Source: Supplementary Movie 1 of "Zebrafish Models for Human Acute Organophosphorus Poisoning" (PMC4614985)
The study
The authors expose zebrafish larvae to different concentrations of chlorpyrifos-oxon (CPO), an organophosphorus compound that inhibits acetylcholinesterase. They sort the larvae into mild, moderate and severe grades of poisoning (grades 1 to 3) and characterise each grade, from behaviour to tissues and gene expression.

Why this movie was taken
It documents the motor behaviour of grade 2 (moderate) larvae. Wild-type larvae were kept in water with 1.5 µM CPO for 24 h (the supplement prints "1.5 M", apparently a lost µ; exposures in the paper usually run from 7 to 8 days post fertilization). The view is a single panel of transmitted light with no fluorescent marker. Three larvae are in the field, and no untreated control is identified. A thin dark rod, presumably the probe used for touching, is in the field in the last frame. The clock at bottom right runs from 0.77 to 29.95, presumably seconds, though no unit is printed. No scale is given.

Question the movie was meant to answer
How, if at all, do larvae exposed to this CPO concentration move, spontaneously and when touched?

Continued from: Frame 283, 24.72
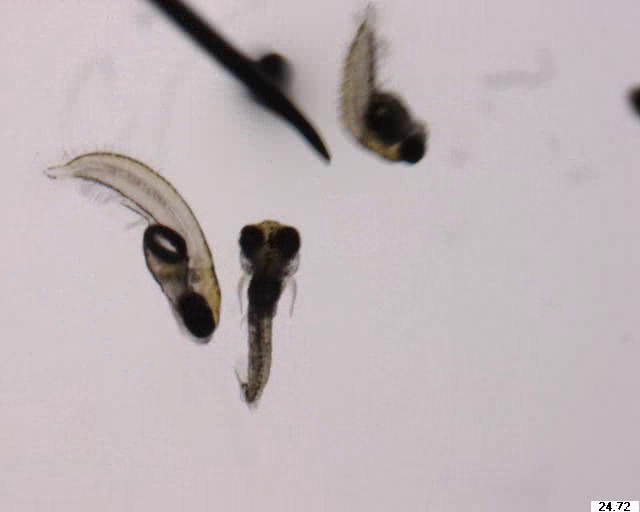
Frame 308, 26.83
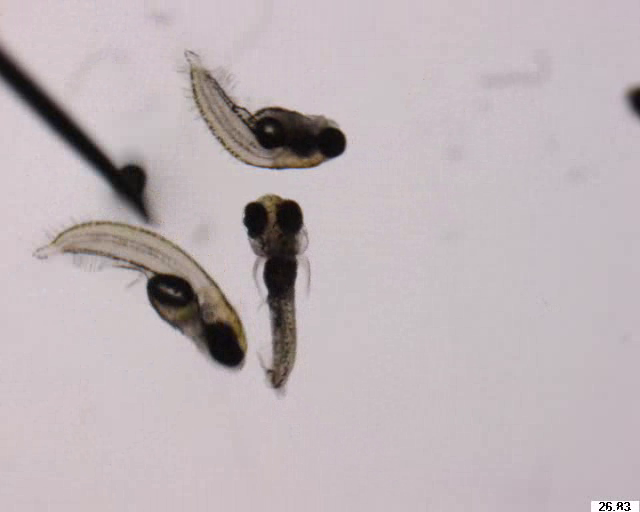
The upper larva does not turn its rapid displacement into a swim, which favours a shove over an active escape. After crossing two-thirds of a body length in 0.16 s, it drifts only about another quarter over the next 0.34 s, partly tail-first, and returns to focus side-lying and arched. The third larva's head shifts a similar way, so shared water motion could explain this last drift; an aborted twitch remains possible.

Trunk probing again evokes no visible escape. The larva moves tail-first with the rod across its belly side, trunk and back. Its arch looks wider by 26.16 and stays so after release. A stiff trunk pulled open should recoil, so it has probably rolled into fuller profile, although slight muscle relaxation is possible.

The third larva fails a cleaner head touch. Near 26.5 to 26.6 the submerged tip reaches the snout between its eyes, and the larva barely shifts, trunk shape and spread pectoral fins unchanged; nor does it swim after the tip leaves. With so little pushing, the absent C-bend is easier to judge than before. The left larva moves belly-ward as the submerged rod nears its back, its tail end shifting about twice as far as its head, arch intact. A push or water motion is likely, but a reflex cannot yet be judged.

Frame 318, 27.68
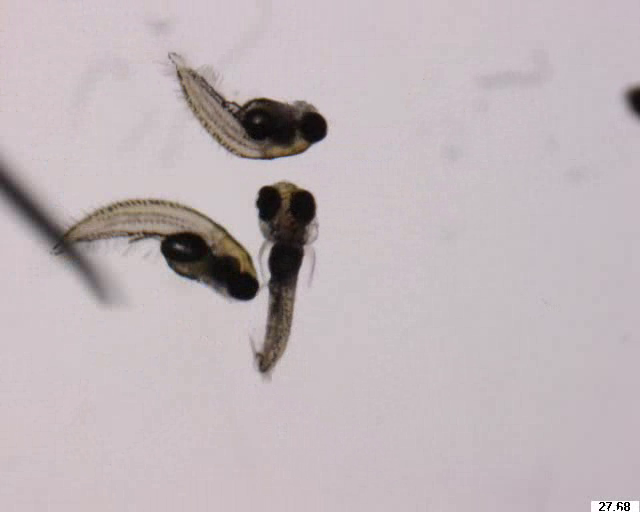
The left larva does not turn the movement left open at 26.83 into an escape. It drifts on by less than a tenth of its length, then holds still until 27.42, though the rod was probably above the water for much of that pause, so the pause itself is not a failed touch test.

Pressing at the swim bladder region then swings the head toward the back by about a quarter of a body length within 0.1 s. By 27.68 the body has turned roughly 20° about an almost still tail and rolled enough to show both eyes. The speed would suit a reflex, but the rod tip moves the same way and the belly-ward arch persists, favouring a push on a stiff trunk. Blur could hide a left-right twitch, so later swimming would be the test.

The upper larva shifts slightly tail-first and the third turns a little, still back-up; without visible tail beats, both probably follow the water.

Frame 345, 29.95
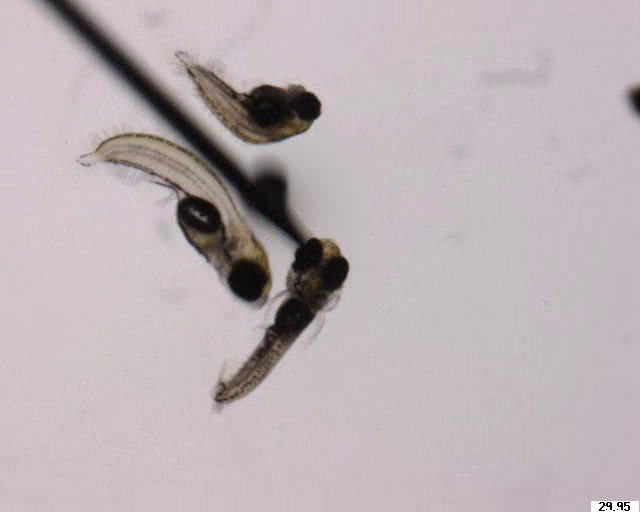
The movie ends without any of the three larvae completing a clear touch-evoked escape. The left larva falls back to full profile by 28.10, without swimming after the earlier press. With the rod then at its trunk, it drifts slightly tail-first. Between about 28.4 and 28.6 it moves headfirst, tail by about a third of a body length and head by less. Headfirst travel could suggest a weak reflex, but the submerged rod lies against its trunk at that moment and moves the same distance in the same direction, so it is most likely pushed; the rod reaches the tail tip only afterwards. It then rolls to show both eyes and by 29.20 has barely moved further.

The third larva moves mainly tail-first by about a third of its length as the rod reaches its head, probably pushed, then stops. The last eye contact cannot be judged. The upper larva rolls as the rod presses across it and partly recovers.

Overall, persistent arching and missing swims fit cholinergic neuromuscular failure, but central or sensory failure remains possible. The heartbeat and throat movements seen before probing show living larvae whose loss falls mainly on trunk and fins. The third larva's repeated righting may reflect residual postural control.

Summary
Zebrafish larvae escape touch when sensory neurons recruit hindbrain and spinal circuits, and motor neurons release acetylcholine that bends the trunk left and right. Rhythmic swimming needs acetylcholinesterase to clear that transmitter; CPO blocks the enzyme, so muscle may be overdriven and later fail.

Here two larvae lay on their sides, arched belly-ward, from the start (0.77), and none swam before probing (to 4.82). They were alive: the left larva's heart region pulsed about 1.7 times per second, and the upper larva's throat moved twice (near 1.2 and 2.9). Head and trunk probing of all three (about 5.6 to 29) produced shifts, rolls and turns that mostly followed the submerged rod, with the arch retained and no sustained swim afterwards. The third larva, usually back-up, revealed the same arch when tipped (13.43, 15.36, 22.45). It returned to back-up each time, most completely by 23.92. The upper larva's fast displacements (23.21, 24.72) could include weak twitches, but pushes are more likely. Stiff, tonically contracted or deformed trunks, with failing neuromuscular transmission, are the leading but unproven explanation. In work on the same model, the moderate grade is characterised by hypercontracture of axial muscle fibres (PMC4882348).

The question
The movie answers partly. These larvae showed no spontaneous swim or pectoral-fin beat, although rod-free observation lasted only a few clock units, and no completed escape despite repeated touching. Only moments when the rod was in the water count as touches; it often hung above. The best evidence is head contact with the third larva (12.33 to 12.75, about 15.0, 21.4 to 21.6, and 26.5 to 26.6, when it was hardly pushed) and the upper larva's failure to keep swimming after 23.21 and 24.72. Weak twitches cannot be excluded at 23.21 and 24.72, because pushing, blur and sampling gaps could hide them; the left larva's headfirst shift before 28.77 matched the rod's own movement. The final eye contact (29.95) has no follow-up. The authors' caption calls the larvae completely paralysed with the touch escape abolished; the trunks fit that, but the throat movements suggest some cranial muscle still worked. In the companion movie, a larva at half this concentration holds its trunk stiff but beats its pectoral fins in bursts, often about 1.7 s apart, so fin loss here may reflect the higher dose. With three larvae and no untreated control, the film shows severely reduced movement but cannot attribute it to CPO or locate the failed step.

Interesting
1. All three larvae share a belly-ward arch that outlasts handling. Stronger tonic contraction of ventral than dorsal muscle could cause it, as could fixed muscle or axial damage. The arch is certain, its cause is not. Curare-like blockade should relax contraction but not deformity; muscle birefringence and histology would show damage.

2. The upper larva's throat moves twice while its trunk stays still. Jaw or gill-arch muscle may resist poisoning better than trunk muscle, or receive stronger rhythmic drive. I am confident of the movement, less so of which muscle makes it, and later handling hides whether it continues. Close-up recording of jaw and trunk together would test this.

3. The third larva repeatedly returns to back-up, while its neighbours settle on their sides. Vestibular drive to fins or trunk may survive in it, or its weight distribution may tip it passively. I am confident of the recovery, unsure of its mechanism. High-speed side views before and after anaesthesia would separate these.

4. The side-lying larvae have narrow, pointed tail ends and bristle-like strands along the fin margins (0.77, 23.21); the lower-dose larva has similar strands. Their fin folds may be collapsed or eroded, which would weaken thrust. Confidence is low, since intact folds can be too transparent to see and there is no untreated control. Imaging fin epithelium and actinotrichia in treated and untreated siblings would test this.

